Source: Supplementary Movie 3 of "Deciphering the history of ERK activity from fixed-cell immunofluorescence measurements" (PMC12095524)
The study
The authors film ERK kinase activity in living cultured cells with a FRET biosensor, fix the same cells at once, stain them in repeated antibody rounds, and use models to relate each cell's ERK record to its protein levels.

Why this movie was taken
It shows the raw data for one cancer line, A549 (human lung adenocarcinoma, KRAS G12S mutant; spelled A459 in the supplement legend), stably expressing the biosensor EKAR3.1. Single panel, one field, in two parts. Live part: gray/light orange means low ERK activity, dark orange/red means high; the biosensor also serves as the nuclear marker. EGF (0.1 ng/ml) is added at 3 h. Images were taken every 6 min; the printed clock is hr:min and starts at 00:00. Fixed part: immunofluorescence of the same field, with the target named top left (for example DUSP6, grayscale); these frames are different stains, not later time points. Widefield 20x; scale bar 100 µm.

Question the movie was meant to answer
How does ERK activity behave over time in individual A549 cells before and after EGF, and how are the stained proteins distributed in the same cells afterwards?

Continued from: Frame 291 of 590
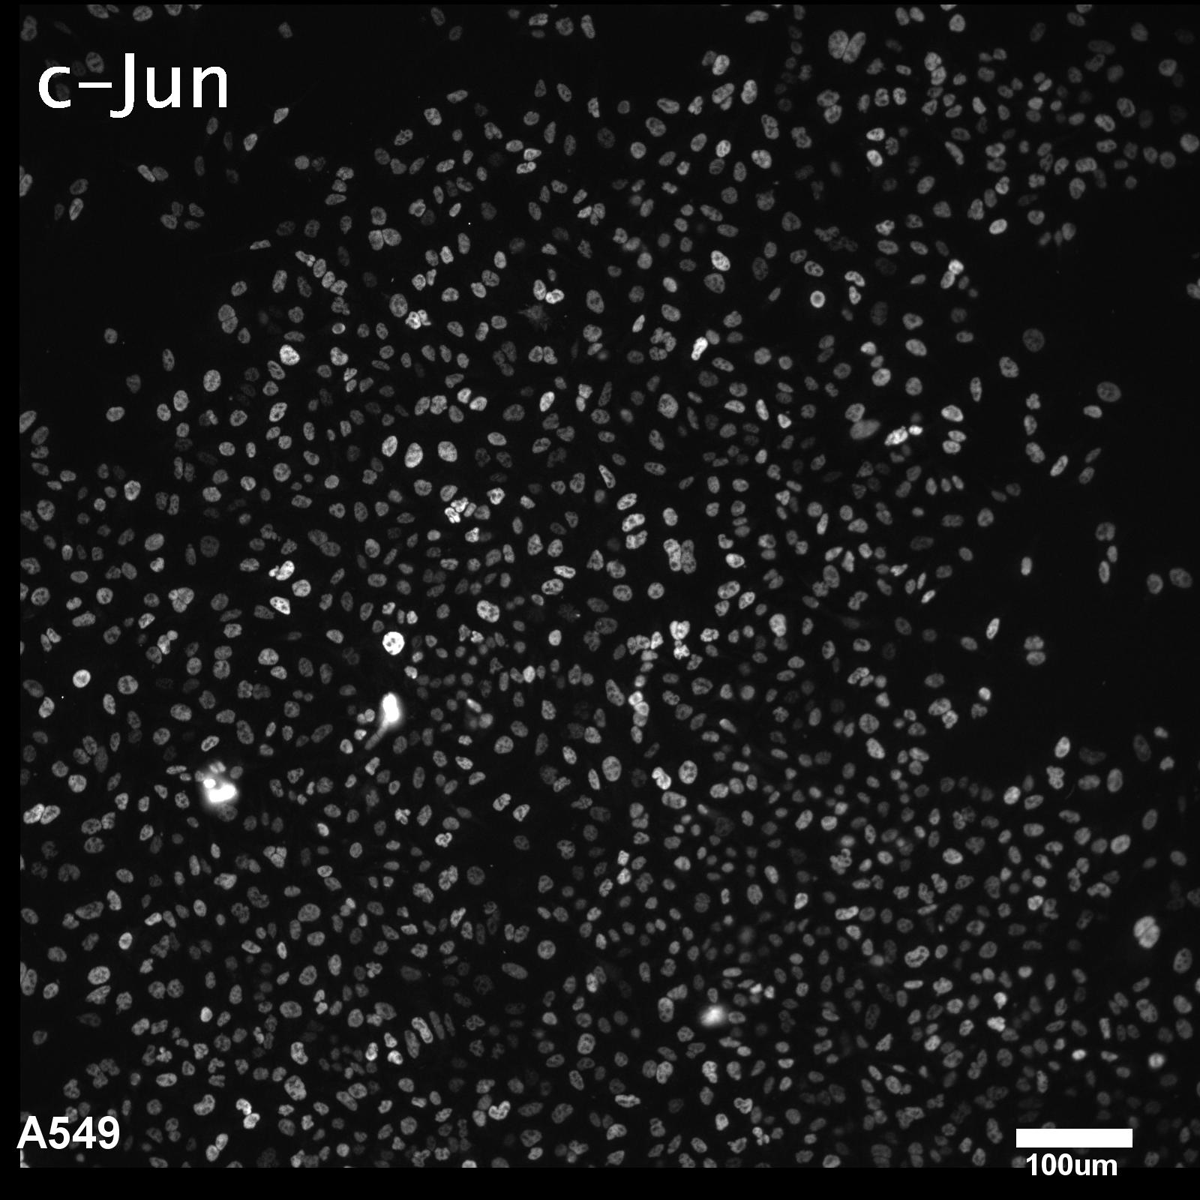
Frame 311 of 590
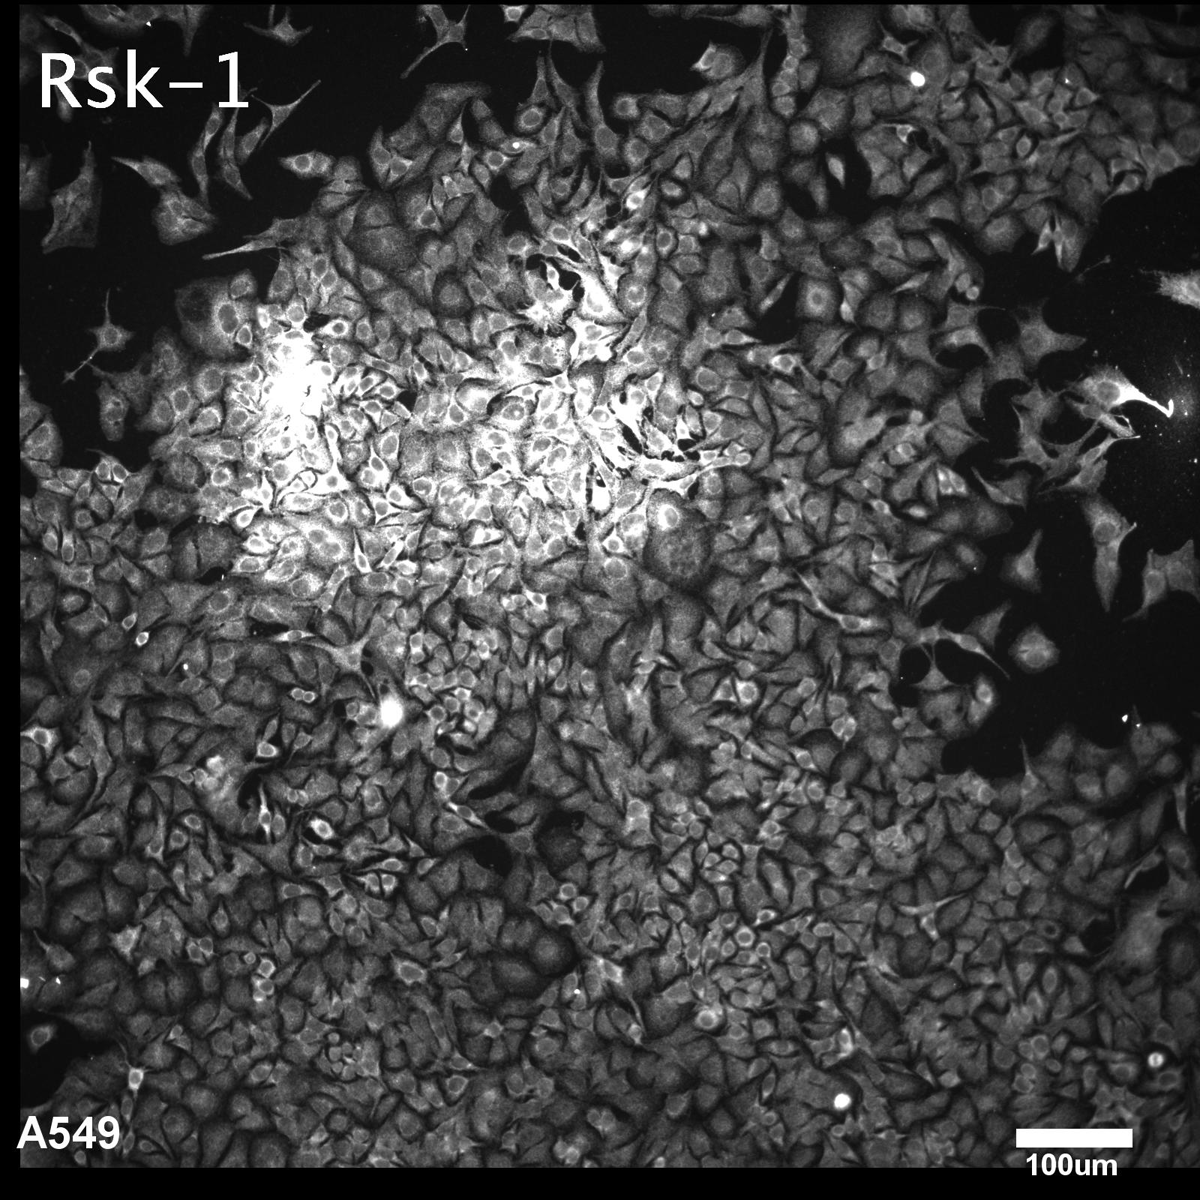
These fixed A549 cells hold total RSK1 mainly in the cytoplasm, with many nuclei dimmer than the bright cytoplasm around them, in contrast to nuclear c-Jun. In other cells, inactive RSK1 waits in the cytoplasm with ERK docked to it. Active ERK switches it on and part of it enters the nucleus, where it phosphorylates targets such as CREB and the Fra-1 relative c-Fos; RSK can also restrain SOS. The lack of widespread nuclear accumulation fits the largely adapted population, but total protein cannot report RSK activity.

The intense upper-left-centre patch crosses many cells and erases cell borders at its core, while c-Jun showed no matching patch. Trapped or pooled antibody is therefore more likely than a neighbourhood rich in RSK1, and measurements there are less trustworthy. Elsewhere, compact cells again look brighter than flat ones, probably partly from thickness.

The two central nuclear halves lie in one broad, RSK1-dim area with no border visible between them, which could mean a binucleate cell. Their very unequal Egr-1 argues against this, because nuclei sharing a cytoplasm should import similar amounts; two flat, tightly joined cells fit better.

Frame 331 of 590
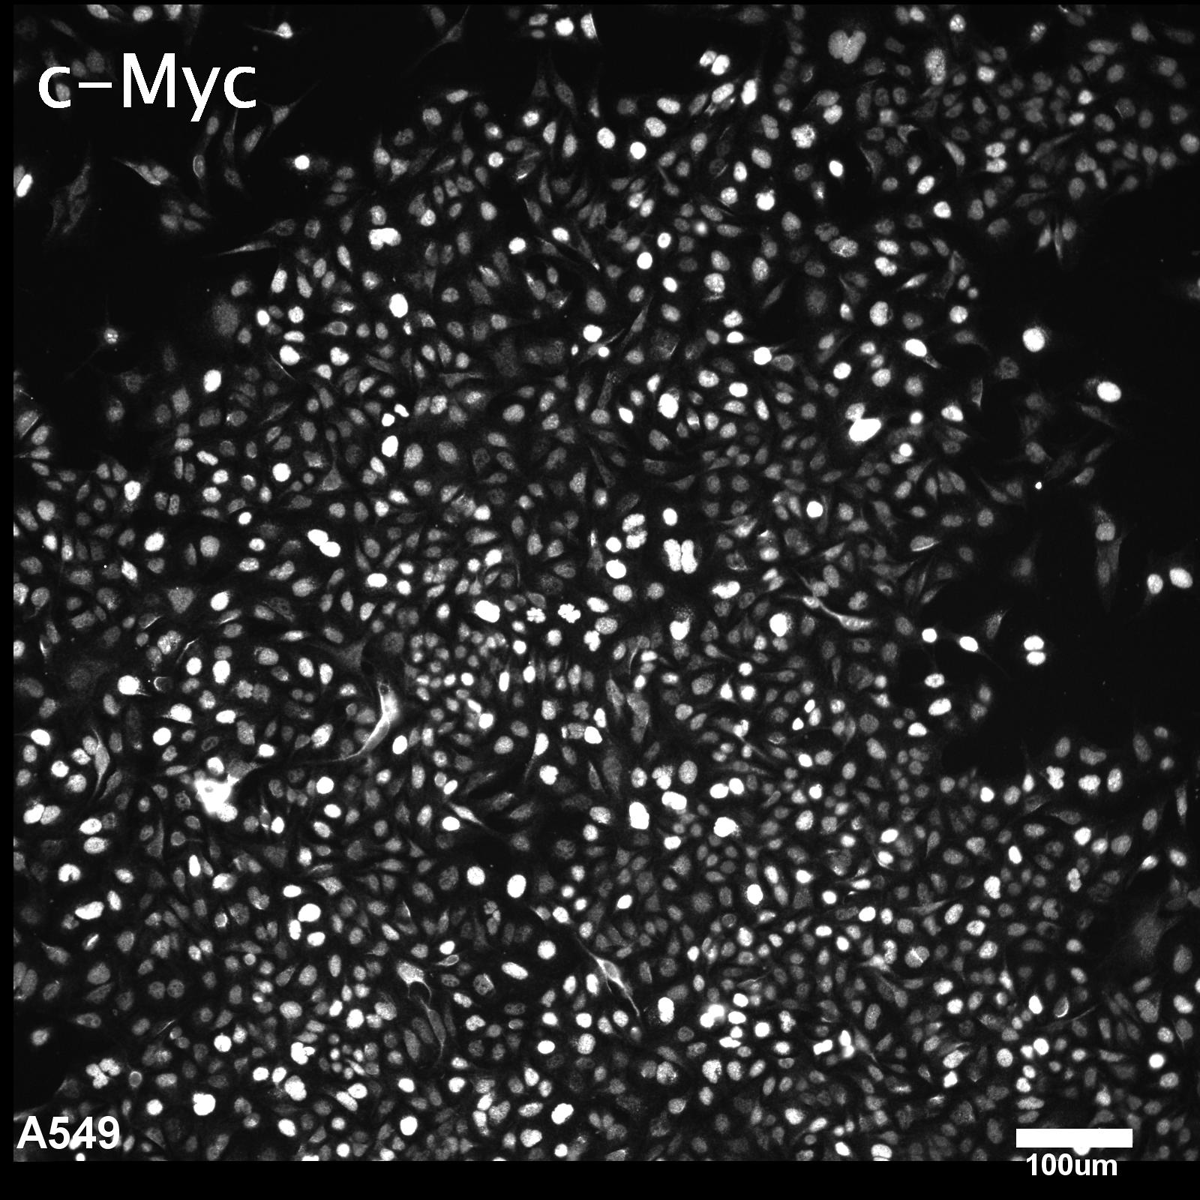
C-Myc is concentrated in the nuclei of these fixed A549 cells, as expected for a transcription factor, but its level varies steeply: scattered nuclei are saturated beside faint neighbours. In other cells c-Myc turns over in tens of minutes. ERK phosphorylation at Ser62 stabilises it, while GSK3 phosphorylation at Thr58 marks it for destruction, so c-Myc could report recent ERK output and growth drive together. The pair beside the open gap is among the brighter nuclei, but across matched cells c-Myc follows the ERK record only weakly (rank correlation about 0.1), so other growth inputs must set most of its level.

Residual EKAR3.1 fluorescence does not explain the bright nuclei: nuclei with and without detectable sensor have the same typical c-Myc signal and the same share of very bright cells. The two flower-shaped nuclei near the centre are sharply visible and bright, so these cells, low in Fra-1 and c-Jun, are not simply depleted of nuclear protein, and their survival to fixation supports misshapen interphase nuclei over apoptosis.

The RSK1-bright patch has no c-Myc counterpart, again favouring trapped antibody. The central nuclear halves are similarly bright, unlike their Egr-1, so this stain alone cannot decide between one binucleate cell and two joined cells.

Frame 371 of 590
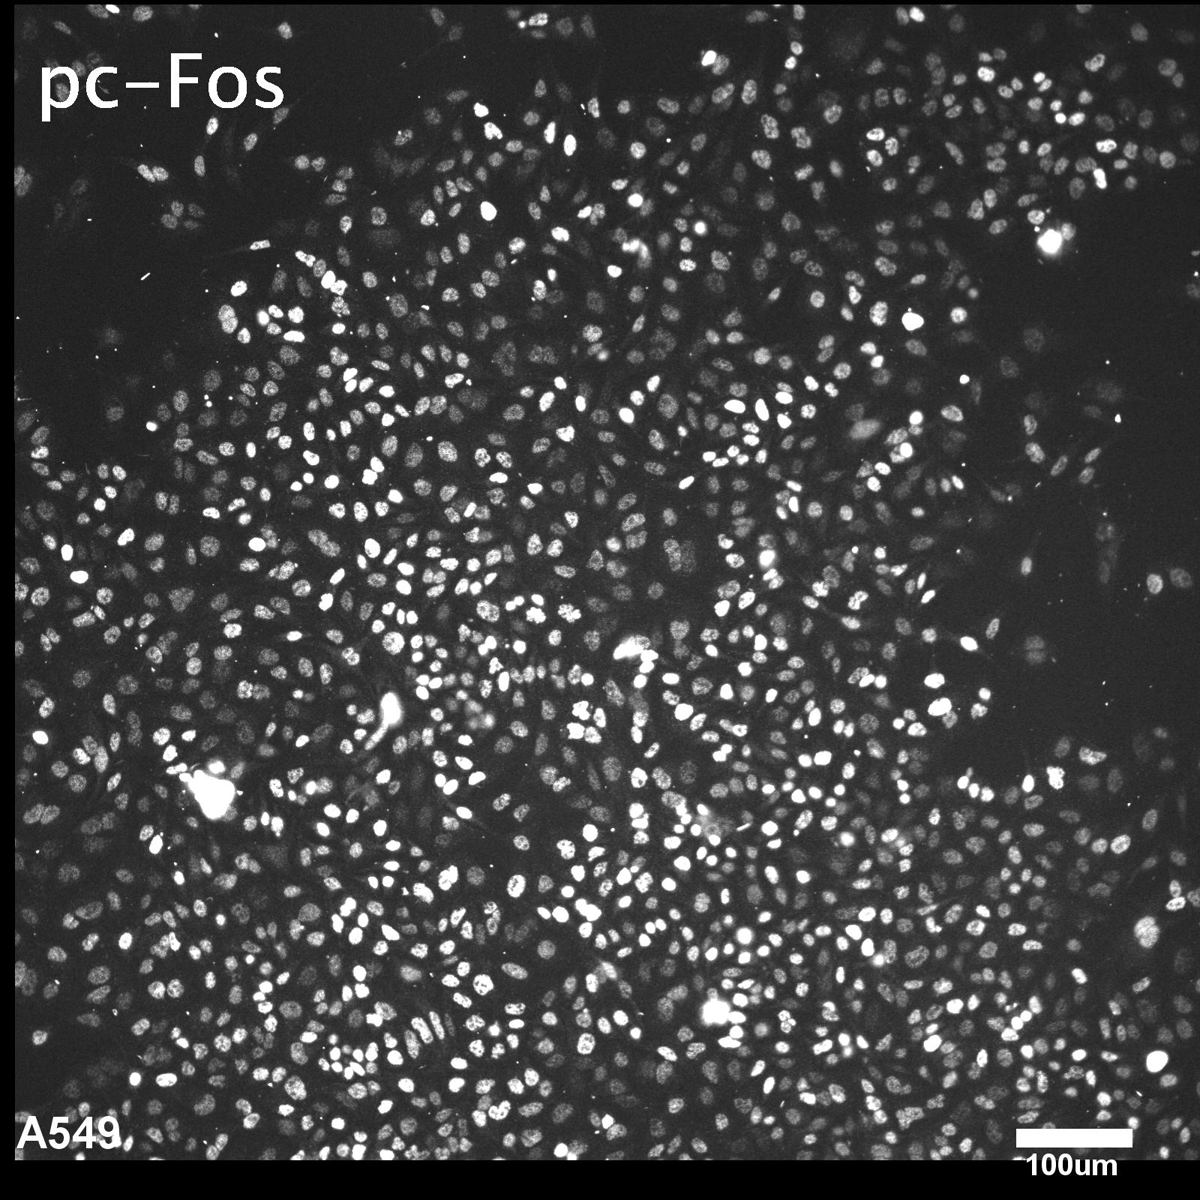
These fixed A549 cells hold total GSK3β throughout their cell bodies at fairly similar levels, so enzyme abundance alone is unlikely to explain the steep c-Myc differences. Activity could still differ, because AKT and RSK inhibit GSK3β by phosphorylating Ser9, which this stain does not report.

Phospho-c-Fos lies in many nuclei at graded levels, sparing dark nucleolus-like patches. In other cells, ERK and RSK phosphorylation stabilises newly made c-Fos, so it can sense sustained ERK output. Here it follows Egr-1, another immediate-early product (rank correlation 0.61), but not Fra-1 (0.06), so antibody cross-reaction with Fra-1 is not the main source. It follows the final sensor reading only weakly (0.08), so other kinases or a short-lived shared immediate-early drive probably contribute.

Several isolated c-Myc-bright cells in the right-hand gap, including a close pair, are faint here, as are the central paired nuclei, whereas two nuclei at the gap's edge are bright in both. c-Myc and phospho-c-Fos therefore report different inputs. The flower-shaped nuclei are bright for phospho-c-Fos while nearly lacking Fra-1, which separates the two FOS-family signals within single cells.

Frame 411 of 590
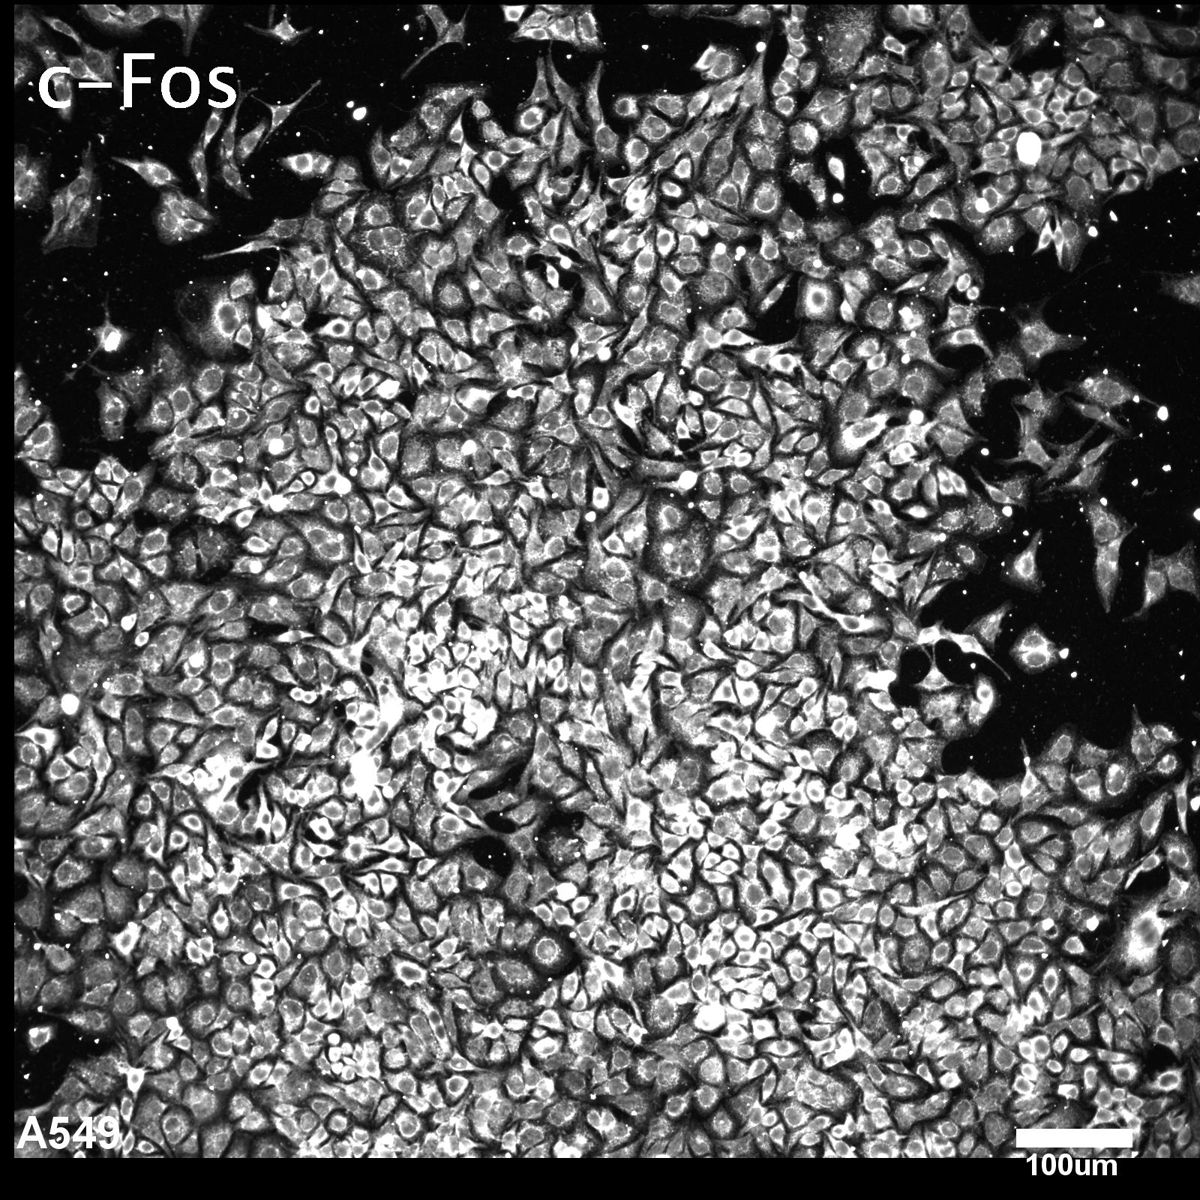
Total c-Fos fills the cytoplasm of these fixed A549 cells and often rims the nuclear envelope, leaving many nuclei dimmer, whereas phospho-c-Fos was nuclear. A small phosphorylated nuclear pool could coexist with cytoplasmic c-Fos, which in other cells can associate with the ER [PMC3534677]. But c-Fos is short-lived and EGF came almost 16 h before the last live frame, so little may remain; much of this signal is probably nonspecific. Crowded compact cells are brightest, again probably partly from thickness. The mismatch is therefore a weaker argument against the phospho-c-Fos stain, which tracked Egr-1, than against this one.

EZH2, the PRC2 enzyme that methylates histone H3K27 and silences genes, occupies nearly every nucleus, including gap cells faint for phospho-c-Fos. E2F drives EZH2 in cycling cells, but the protein can outlast the phase that made it, so this breadth does not by itself measure proliferation. It follows ERK hardly at all.

In the right-hand gap, two nuclei abut within what looks like one body, though earlier stains showed a partial dark line between them. The central nuclear lobes are both EZH2-rich, including the one poor in Egr-1; whether they belong to one cell or two is not shown by this stain.

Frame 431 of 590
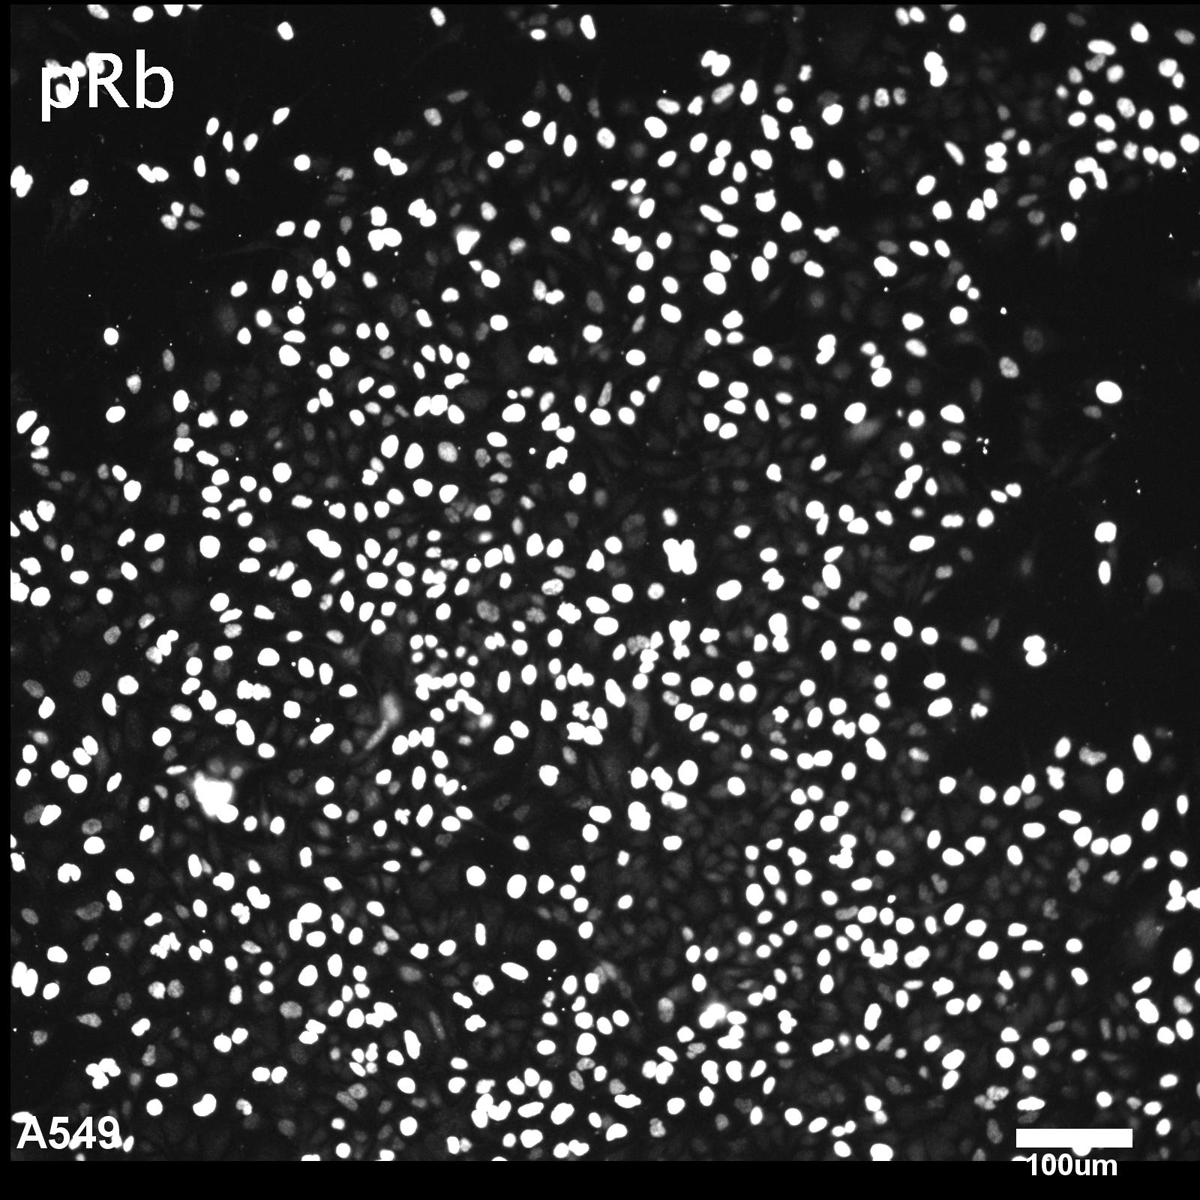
These fixed A549 cells split into two broad groups for phosphorylated Rb: about 42% of nuclei are near saturation, 44% sit close to background and only 14% fall between. In other cells, cyclin D-CDK4/6 and then cyclin E-CDK2 phosphorylate Rb, releasing E2F and reinforcing CDK2, and this feedback makes the switch near-bistable. Bright cells have thus probably committed to the cycle, while faint ones are likely in early G1 or quiescent. Commitment has not yet produced visible growth, because the number of sensor-bearing nuclei did not rise over nearly 19 h of filming; divisions were few, and deaths or departures may offset them.

ERK promotes cyclin D1, but its recent level need not match this slower decision, and matched cells show only a weak link (rank correlation about 0.16). c-Myc follows pRb far more closely (0.64), as expected if both belong to the cycle-entry programme. Crowding is not decisive: the pRb-bright share is nearly the same, 43 to 46%, from sparse to dense neighbourhoods, despite a pRb-poor area below the centre and a pRb-rich compact group left of it.

The isolated gap pair is pRb-bright, as are the central nuclei; one flower-shaped nucleus is bright and the other intermediate. Abnormal nuclear form therefore does not appear to prevent cycle entry.

